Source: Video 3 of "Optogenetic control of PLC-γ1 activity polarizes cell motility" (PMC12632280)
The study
The authors built OptoPLC-γ1, in which blue light brings Halo-tagged PLC-γ1 to the plasma membrane through the iLID-SspB pair. They express variants in Plcg1-null mouse embryonic fibroblasts and examine enzyme activity and cell edge movement.

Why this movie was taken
It tests light dose. One cell expresses OptoPLC-γ1 with the cancer-associated activating mutation S345F. Left: confocal image of OptoPLC-γ1 labelled with JFX554 Halo ligand, shown inverted (darker is brighter signal). Right: cell mask compared with the mask just before photoactivation (black outline); tan is common area, red protruded, blue retracted. Two regions on opposite sides are lit together at 488 nm: purple dashed box 0.2x power, pink dashed box 0.1x. In a second photoactivation of the same cell the powers are swapped between sides. "Light On" marks illumination. Images every 30 s; each photoactivation about 30 min, under 10 min apart. Clock mm:ss; it probably restarts for the second photoactivation (unsure). Scale bar 20 µm.

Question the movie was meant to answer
How do the cell's edges and shape behave when two opposite sides receive different light doses, and when the doses are swapped?

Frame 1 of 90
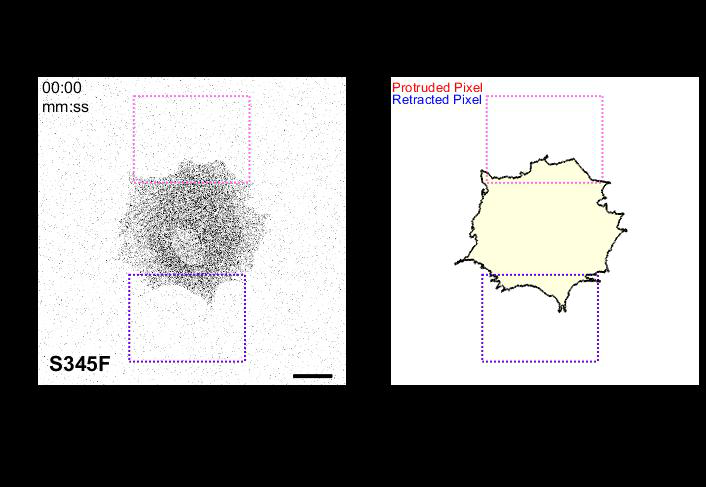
This is a single Plcg1-null fibroblast whose only PLC-γ1 is the light-recruitable S345F form. Normally, activated receptors dock PLC-γ1 at the plasma membrane and relieve its autoinhibition. It then cleaves PIP2 into IP3, which releases stored calcium, and DAG, which recruits effectors such as PKC. In other fibroblast work, these signals and local PIP2 loss alter actin assembly, adhesion and myosin contraction, so an edge could either advance or withdraw. Here, blue light replaces receptor docking by letting membrane iLID capture SspB, while S345F is known to raise the enzyme's activity. Lighting opposite edges at a twofold power difference asks whether the cell reads the difference in dose as a direction.

The cell is still at rest, with no light indicated. OptoPLC-γ1 looks cytosolic: its signal is strongest over the thick cell body, excluded from the oval nucleus and faint toward the thin margin, with no visible enrichment at either targeted edge. The cell is spread and has no clear front. Its margin is angular, and on the side due the higher dose, nearer the nucleus, concave arcs flank a pointed extension, probably held by adhesions under tension. The mask is all common area, as expected at baseline.

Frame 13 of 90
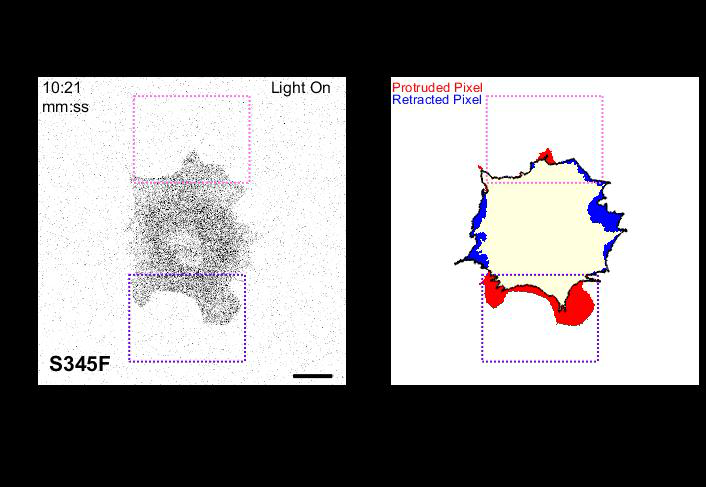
The fibroblast is turning the dose difference into a direction, loading OptoPLC-γ1 onto the higher-dose edge and advancing mainly there while its unlit flanks withdraw. Within two minutes the OptoPLC-γ1 signal in that existing margin is about a third higher than before light, while the lower-dose margin stays unchanged. With only one frame before light this is a simple comparison, but it suggests that recruitment comes before the lobes and that 0.1x light recruits too little to detect. Small advances also appear within two minutes. From about 5 to 10 minutes the pointed extension broadens into a rounded lobe, with a smaller lobe at the other corner. This fan-like spreading suggests branched actin growth, perhaps helped by cofilin freed from PIP2 or by DAG–PKC relaxing myosin; in other fibroblasts, PLC/PKC control of myosin IIA is needed to steer toward PDGF [PMC7164671]. The arc between the lobes advances much less, perhaps held by contractile actin bundles.

The lower-dose edge extends only one small tip and slips back slightly at a shoulder. The flanks begin retracting at about 3–4 minutes, after protrusion starts and more deeply on one side, so their withdrawal is probably indirect, through membrane tension, competition for actin or spreading contractility. The two edges differed in shape beforehand, so only the swap can separate dose from prior bias.

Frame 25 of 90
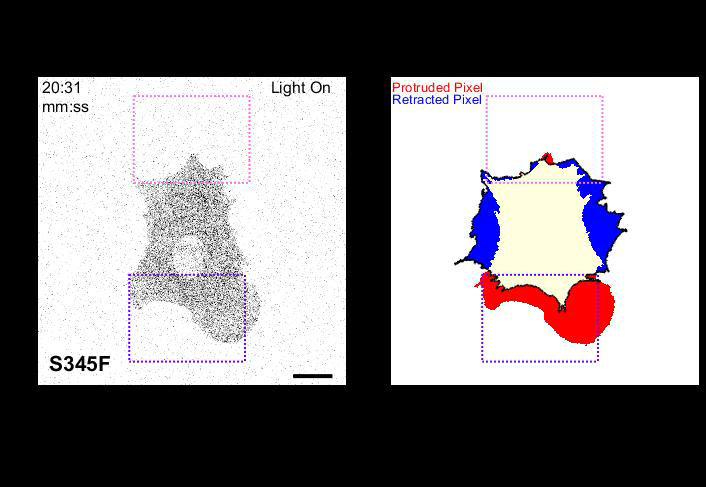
The fibroblast has committed to one dominant front at the higher-dose edge and is polarising around it. The nucleus begins to follow, shifting about 4 µm toward the front, while the low-dose end stays anchored, so the cell is stretching and reshaping more than moving off. The larger lobe keeps broadening, at roughly 1 µm/min, while the smaller corner lobe stalls and the arc between them creeps forward. Probably the strongest lobe wins through Rac–actin feedback and limited membrane and actin.

From about 14–15 minutes this lobe spreads sideways beyond the lit region, so protrusion no longer needs direct light at every point. DAG or active Rac may spread within the membrane, or the actin network may push outward; stray light is also possible. OptoPLC-γ1 looks sparser in this overhang than in the adjoining lit lobe, fitting local recruitment.

The flanks keep withdrawing, losing their spikes and becoming smoother and concave, as expected if adhesions release and contractile actin pulls the sides in. The low-dose tip slips back and its shoulder retracts further, so the lower dose supports no sustained protrusion here.

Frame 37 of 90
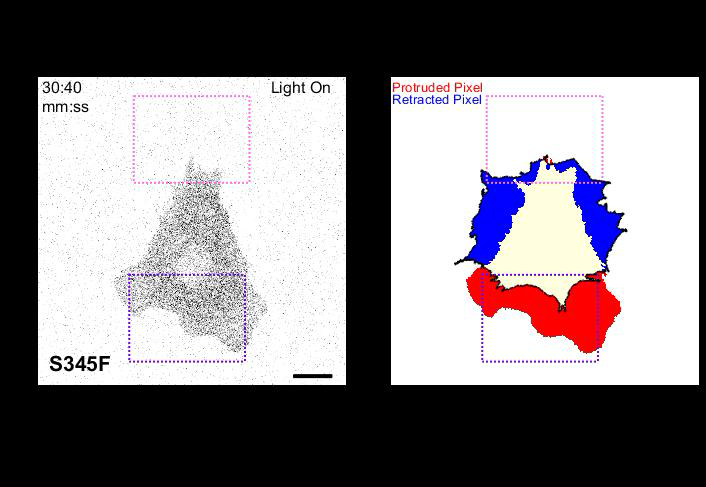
The fibroblast pairs late front growth with collapse of its back, so it is now polarised into a broad front and a tapering tail pointing at the low dose. The small corner lobe resumes spreading outward beyond the light within about three minutes, so no single lobe has won. Meanwhile the tip of the large lobe barely advances until about 27 minutes, perhaps as membrane tension rises or newer adhesions share the load.

At about 27 minutes two things change together. The flank shoulder bordering the low-dose region gives way fairly quickly, leaving thin strands that look like retraction fibres. The front re-accelerates: protruded area grows about twice as fast as before, roughly 60 against 30 µm² per minute, and the tip moves at about 1 µm/min. Adhesions probably fail under myosin pull, and the freed membrane or lowered tension may feed the front, though their near-simultaneous timing cannot show which drives which.

Low-dose OptoPLC-γ1 does not prevent withdrawal even inside the lit region, where the shoulders retract and the early tip extension nearly disappears. The tail tip remains anchored, but the nucleus shifts about 6 µm further toward the front, so the cell body is starting to move while the tail holds.

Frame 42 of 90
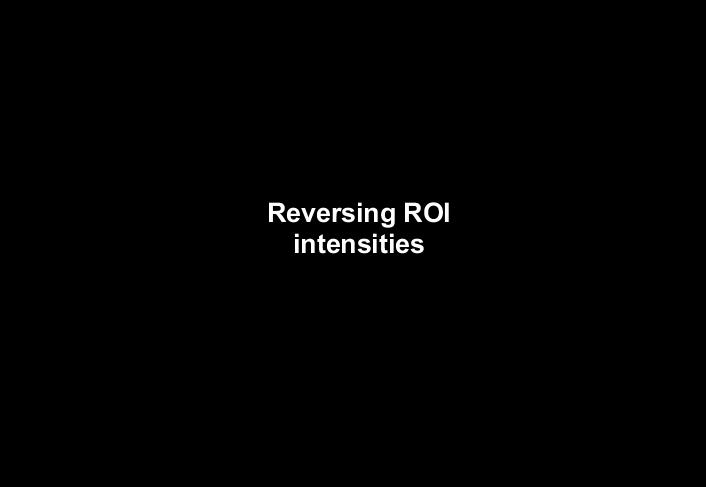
The fibroblast is out of view here: a title card marks the gap of under 10 minutes before the doses are swapped, so this movie does not show how the cell behaves in the dark. In other work, iLID releases SspB within a few minutes of darkness, so OptoPLC-γ1 has probably returned to the cytosol, with lipid kinases rebuilding PIP2 and DAG being cleared. The cell's structure should be slower to reset. The broad actin front, its new adhesions and the contractile tail could outlast the signal as a memory of direction.

That makes the swap a demanding test. The established front will get the weaker light and the tapering tail the stronger. If the tail spreads and the old front withdraws, relative PLC-γ1 dose must override both prior shape and built-in polarity. If the old front keeps advancing, stored polarity or the original edge bias matters more. Any front relaxation during the unseen gap could complicate that reading.

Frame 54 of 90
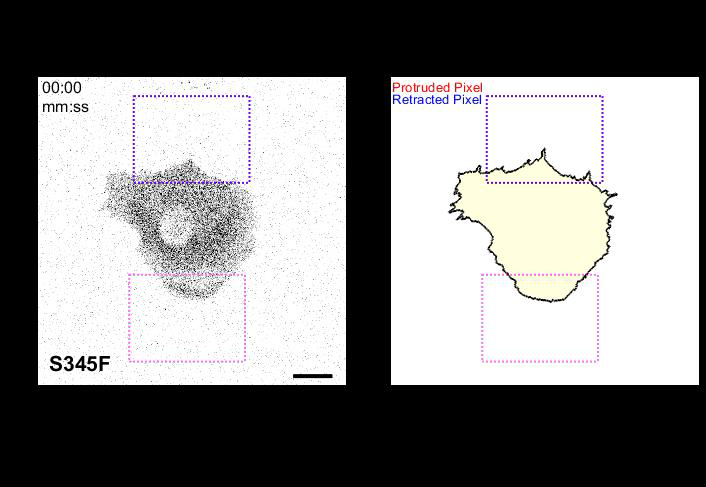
The fibroblast is at its new baseline, with no light indicated and the mask outline reset, so this shows what it carries out of the first stimulus. The two lit regions keep their places and only their powers are exchanged, so the stronger light will now fall on the former tail. OptoPLC-γ1 again fills the cytoplasm around the nucleus, which fits iLID release in the dark.

Little of the old polarity remains. The old front has drawn in by about 25 µm to a smooth, narrow lobe, the old tail has spread into a broad spiky end, and the nucleus lies about 20 µm back toward that end. In a companion movie of the same mutant, protrusions begin shrinking soon after light goes off while the rear keeps retracting, so this front probably also needed continuing OptoPLC-γ1. Part of the displacement could come from re-centring the field, but the change of shape could not.

The spiky end is drawn into a point between shallow concave arcs; its spikes are probably retraction fibres or filopodia held by adhesions. The old front's rim is denser than the zone behind it, and without light this is more likely a thick ruffle than recruitment.

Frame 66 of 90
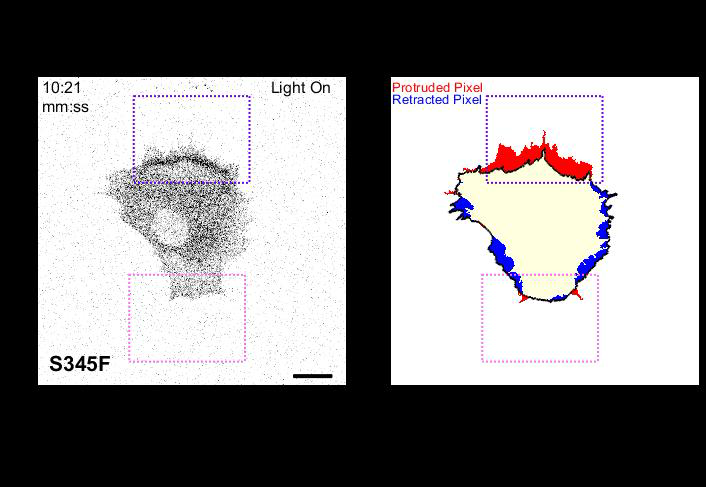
The fibroblast is building a front at the edge now given the higher dose, the old tail, while the old front stalls under the lower dose. Its direction therefore reverses with the light. Protrusion starts as thin spikes by 2–4 minutes, which swell into lobes by about 5 minutes. From 7 to 10 minutes the lobes merge sideways, filling the concave arcs, while the central tip stops advancing. Filopodia-like spikes therefore probably seed a branched-actin sheet.

OptoPLC-γ1 rises gradually in the higher-dose margin from about 3 minutes, as the spikes grow, so recruitment may accompany or trigger spreading. It then forms a dense arc from about 7 minutes, which broadens and lies slightly behind the leading margin. The arc could be recruited enzyme concentrated in folded, ruffling membrane. The signal also rises slightly at the low-dose end, so thickness as well as recruitment may contribute.

The low-dose end pokes out one point within the first minute, withdraws it by two, and loses its dense rim, supporting a transient ruffle. It then squares off between two anchored corner tips. The flanks retract as the front grows, again suggesting indirect contraction or tension and narrowing the rear.

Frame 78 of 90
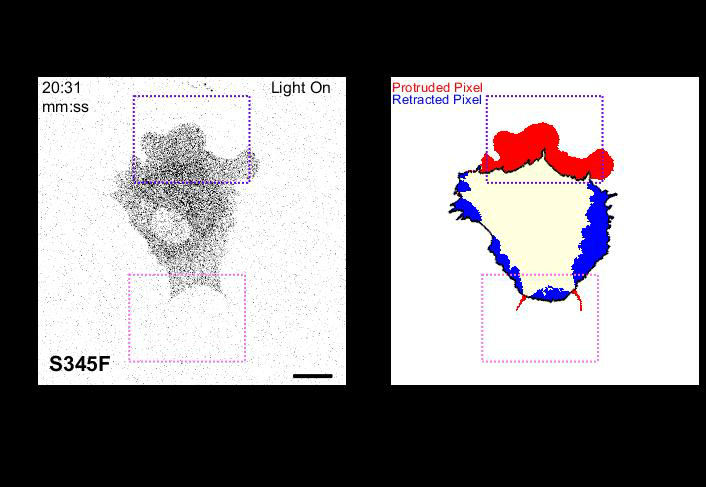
The fibroblast is turning its ragged new front into rounded lobes at the higher-dose edge, while its low-dose end is under tension rather than spreading. The sheet does not stay merged, and the central tip, which had stalled, now leads. By about 17 minutes, a broad central lobe and a smaller neighbour bulge forward, and the far corner spreads sideways past the lit region, as in the first stimulus. Branched actin growth has probably overtaken the spikes.

OptoPLC-γ1's dense arc breaks up by about 14 minutes. Signal then concentrates in the central lobe, peaks near 17 minutes and evens out as the lobe widens. This fits a thick ruffle flattening into lamella, although transient recruitment is possible without a membrane control.

The flank below the sideways lobe withdraws steadily and most deeply. The low-dose margin bows inward between two anchored corners, a shape expected when contractile actin pulls between adhesions. Thin threads beyond the corners could be fine extensions or previously undetected fibres.

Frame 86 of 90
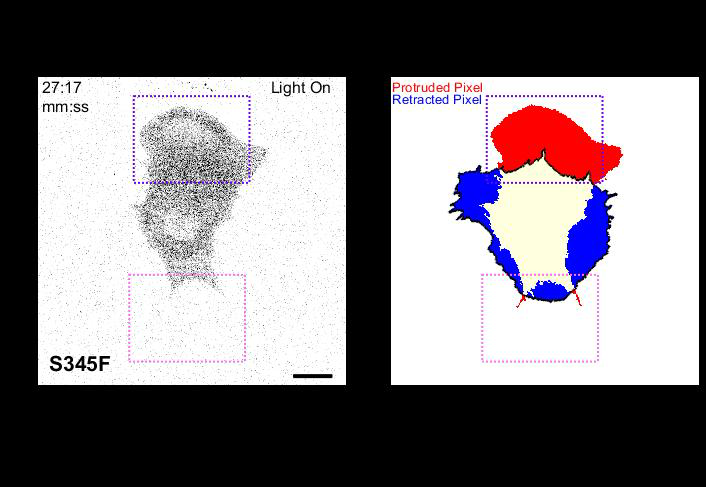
The fibroblast is consolidating its separate lobes into one broad front at the higher-dose edge. Until about 23 minutes the two central lobes mainly fuse sideways with little forward gain; the merged sheet then surges forward at roughly 2 µm/min, and by 27 minutes it has filled the gap to the corner lobe. Neighbouring actin networks have probably joined into one lamellipodium.

The surge begins as the spiky shoulder on the nuclear side gives way, mostly between 22 and 25 minutes. Adhesions probably fail under myosin pull, and the freed membrane may ease tension and feed the front, as the paired changes late in the first stimulus also suggest, though this timing cannot show which drives which. The nucleus swings about 4–5 µm sideways, away from the collapsing shoulder, as if released from one side of a tug between adhesions.

OptoPLC-γ1 forms a dense rim along the advancing margin from about 24 minutes, with a paler zone behind. Recruitment or a thick ruffle could explain this.

The low-dose margin bows several micrometres further inward between corners that hold, and the nucleus hardly moves toward the front, so the cell is polarising more than translocating. The rear threads fluctuate in length, so they are poor evidence of protrusion.

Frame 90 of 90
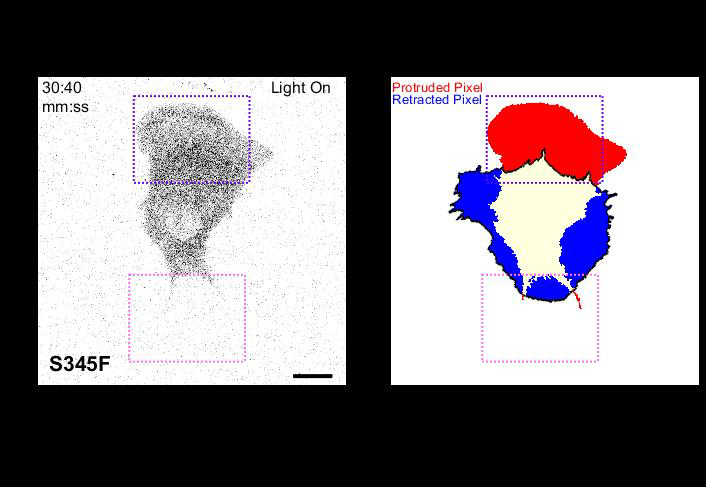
The fibroblast's surge is winding down, with front growth and rear withdrawal slowing together rather than one outlasting the other. The front's crown gains only 1–2 µm in over three minutes and flattens, but its sides and the corner lobe keep creeping outward, so the protruded area still grows at about half the earlier rate by the end. Rising membrane tension probably now limits actin growth. OptoPLC-γ1's dense rim fades into a broader, patchier band, while signal stays strong at the lobe's base, where thicker cytoplasm could explain it as well as recruitment.

Behind the nucleus, both flanks draw in to form a slim neck, and the low-dose margin bows deeper between corners that still hold. This suggests sustained myosin pull against remaining adhesions. The cell's total area has risen by only about 7% since baseline, so it has mostly traded rear for front. The nucleus barely advances, so the cell ends polarised rather than relocated.

In both stimulations the cell built its main front at the edge given the higher dose, and the lit regions kept their places, so the former tail has become the front. One reversal in one cell supports sensing of relative dose, but cannot show whether 0.1x light is simply too weak or the stronger front suppresses the other end.

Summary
OptoPLC-γ1 replaces receptor docking: blue light lets membrane iLID capture the enzyme, bringing S345F to its substrate, PIP2. The resulting calcium and DAG signals and PIP2 loss probably drive actin growth locally and contraction elsewhere; none was imaged here. In companion movies, a recruited Halo tag alone moves no edge, and cells given the PKC inhibitor Gö6976 or the calcium chelator BAPTA-AM still protrude but appear to retract much less.

In the first stimulation, OptoPLC-γ1 rose by about a third in the higher-dose margin within 2 minutes, with no rise at the lower dose. That edge formed lobes by 5–10 minutes and spread beyond the light from 14–15 minutes. The flanks withdrew, a shoulder near the low-dose region collapsed from about 27 minutes, and the nucleus followed the front by about 10 µm.

During the unseen gap, the old front shrank to a narrow lobe and the old tail broadened. The two regions keep identical positions with only their powers exchanged, so the cell remodelled in place.

After the swap, the former tail grew spikes by 2–4 minutes and rounded lobes by 17 minutes, which merged and surged at 23–27 minutes. By 30:40 front growth and rear withdrawal were slowing together. The nucleus moved only about 2 µm toward this front, but swung about 5 µm sideways as a flank shoulder collapsed.

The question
The fibroblast protrudes mainly where the dose is higher, withdraws its unlit flanks, and sustains no broad protrusion at the lower dose, where the margin stalls or retracts. Frames 13–37 show this, and frames 66–90 show the main front on the opposite side after the swap. Retraction nearly matches protrusion, so total cell area rises by only about 5–7% in each stimulation. Direction therefore follows relative dose rather than a fixed cell bias.

The movie answers the behavioural question fairly clearly for this cell, but the mechanism only partly. The old front shrank unseen before frame 54, so the swap did not challenge an intact front. The lower dose recruited no detectable OptoPLC-γ1 in the first stimulation, and without 0.1x light alone, a weak dose cannot be separated from suppression by the stronger front.

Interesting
1. The old front appears to lose roughly 25 µm between stimulations (compare frames 37 and 54). In a companion movie of the same mutant, protruded area falls by about 20% in under 5 minutes of darkness while the rear keeps retracting. Fronts may need continuing PLC-γ1 activity, with contraction outlasting it. Confidence is moderate, because the gap is unseen and re-centring of the field could add to the distance. Test: image through darkness using far-red light only, with actin and DAG reporters.

2. Lobes spread sideways beyond the lit region in both stimulations (frames 25, 78 and 90), where OptoPLC-γ1 is sparser. DAG or active Rac may diffuse, or actin may push outward. The spreading is clear; its cause is uncertain, and scattered light is possible. Test: map DAG, Rac and recruitment at the overhang, then inhibit Rac or Arp2/3.

3. A flank shoulder collapses late in both stimulations, at about 27 and 22–25 minutes, and each time the front's area growth roughly doubles. Failing adhesions may release membrane or tension that aids protrusion, or the growing front may pull the shoulder free. Confidence in the coincidence is fairly high, in the cause low. Test: image paxillin and membrane tension, inhibit myosin, or cut the shoulder by laser.

